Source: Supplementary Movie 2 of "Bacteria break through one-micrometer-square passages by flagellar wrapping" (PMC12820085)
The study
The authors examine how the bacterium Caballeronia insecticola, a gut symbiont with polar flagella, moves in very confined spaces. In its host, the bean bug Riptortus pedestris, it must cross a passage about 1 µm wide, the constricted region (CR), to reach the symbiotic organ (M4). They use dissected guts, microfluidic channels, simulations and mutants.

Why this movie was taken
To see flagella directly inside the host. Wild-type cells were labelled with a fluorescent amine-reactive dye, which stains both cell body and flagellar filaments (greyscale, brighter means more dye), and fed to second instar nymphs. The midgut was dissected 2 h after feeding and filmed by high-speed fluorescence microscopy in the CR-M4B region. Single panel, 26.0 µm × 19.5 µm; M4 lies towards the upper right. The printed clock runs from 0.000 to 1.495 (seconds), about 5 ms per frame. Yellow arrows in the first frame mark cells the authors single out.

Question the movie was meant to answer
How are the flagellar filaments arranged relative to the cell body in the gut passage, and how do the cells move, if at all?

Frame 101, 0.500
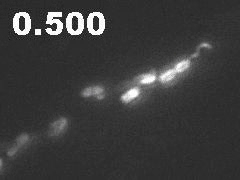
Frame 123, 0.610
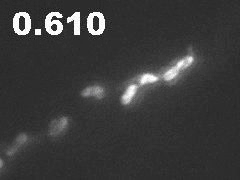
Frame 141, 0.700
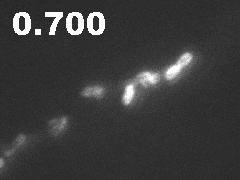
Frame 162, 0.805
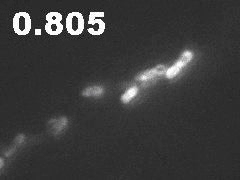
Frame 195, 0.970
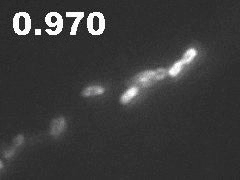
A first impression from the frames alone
The only sustained advance begins as the front helix retracts and continues with no filament ahead. Frames: the M4-facing helix bends near the pole, shortens to a sideways stub and is gone by about 0.655; the front pole advances slowly toward M4 during and after this and stops near 1.05. Before retraction, with the helix extended, the body gains little. Inference: changing from extended to wrapped could turn an ineffective arrangement into a propulsive one with the same pole leading. A push from the filament touching its rear is an alternative, and no band is resolved on this cell.

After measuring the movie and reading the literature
One cell advances as its front flagellum retracts
In a dissected bean-bug gut, one symbiont cell (or dividing pair) made its fastest forward step during the tenth of a second in which its front flagellum was drawn back and then crept on, but two other cells in the same film drew in their flagella without moving.

The test that went against the idea comes first. Three arrowed cells in this movie draw in an extended flagellum; only one, the leader nearest M4, advances. The arrow-2 cell draws in its M4-facing filament within the first 22 frames and stays put to within 0.06 µm. The arrow-3 cell draws in a filament on its other side and also goes nowhere. Retraction is therefore not enough to produce movement here. My earlier neighbour-cell controls were misplaced and have been replaced by a check.

For the leader, the core of the observation holds. Its helix keeps its length to about frame 108, bends at the base and collapses to a sideways stub by frame 122. In that interval both poles move about 0.4-0.5 µm toward M4, the largest step of the movie. Shortening and rear-edge speed align to within about 15 ms, and body length is constant. The fixed arrow-2 cell excludes stage drift. The cell then covers another 0.8-0.9 µm with no filament ahead and stops near frame 207-211.

The stated onset is wrong. After a small retreat, the cell was already creeping at about 1.9 µm/s from frame 75 with its helix fully extended. Retraction marks an acceleration. Net progress before it was about 0.2 µm.

The best explanation remains the paper's: the filament wraps and drives the body like a screw. Figure 1g's right column shows this event and draws it as wrapping. In channel movie S12 one cell advances when wrapped, at a speed close to the leader's later speed, and goes backward or stalls with its filament extended in front. The paper states this for channels and supports it by simulation. Cause is untested in the gut: no helical band or motor direction is resolved, and one aligned event could be coincidence.

A separate power stroke from winding in the filament is now less likely. In S12 the rear barely moved while the filament collapsed. A push by the follower is unlikely for the burst, when a gap was opening, but cannot be excluded later, when its looped filament reaches the leader's rear.

The nearest outside result I opened is H. suis in a mucin channel, where wrapping is followed by movement the other way; P. putida shows the same basal bend before wrapping. What remains new is one time-aligned example in host tissue and two retractions without movement. Deciding between explanations needs many lone leaders and non-wrapping hook mutants filmed in the duct.

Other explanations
(1) Push by the follower's filament. Frames 108-124: 10%; a dark gap opens behind the leader and the follower looks compact. Frames 150-207: 35%; the follower's loop reaches the leader's rear at about frames 154-170, when front-edge speed peaks again at 4.9 µm/s, and the advance ends as the loop changes at about 207-218. Against: rear edge and registration move more evenly than the front there, and the leader keeps moving in frames 190-207 with a gap visible.
(2) Reeling-in toward a filament gripped by mucus. 20% as a contributor. For: the burst is about 3 times the later speed and lasts only as long as the shortening. Against: absent in the S12 retraction and in the arrow-2 cell.
(3) Pulling by the extended helix, or recoil after the frame 20-40 retreat, for the early creep: about 50% for that part. The lower-left cell also moves forward in frames 75-108 and then returns, so local duct or fluid motion is possible too; the fixed arrow-2 cell speaks against whole-field motion.
(4) Filament leaving focus plus drift: 5%. The filament passes through a bent, sideways stage, length is constant, arrow-2 is fixed. After frame 210 tilt or focus may change the lobes, so that part is not interpreted.
(5) Coincidence of two independent events: 15%; with one aligned event and two retractions without motion it cannot be dismissed.

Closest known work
PMC12820085 (source, opened): same event in Fig. 1g; same state-direction relation in S12 in vitro; lacks time-aligned displacement in the gut.
PMC6158295 (H. suis, passages opened): nearest outside paper. One cell in a mucin micro-channel at 343 fps swims the opposite way after its bundle wraps. Differs: phase contrast, not in a host, a reversal.
PMC5711944 (P. putida, passages opened): pull-to-wrap starts with strong bending near the pole, flagellated pole leading. Differs: free liquid, and wrapped is slower (15.5 vs 29 µm/s).
PMC9021275 and PMC6299084: search abstracts only. The earlier C. insecticola wrapping study (ref. 13) did not appear in searches and was not read.
LEFT AS NEW: one time-aligned trace in host tissue, with two same-movie retractions that gave no advance.

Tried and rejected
Neighbour-cell windows of checks: misplaced, withdrawn, redone in a check. Arrow-3 rear edge in a check jumps between body and filament, so its centroid, kymograph and frames were used. Fixed-threshold rear edge: contaminated by the follower's filament; replaced by gradient edges and registration. Waist tracking jumps between minima. Loop-box intensity: poorly placed and dominated by glow; contact judged by eye. S1 as in vivo repeat: filaments not resolved.

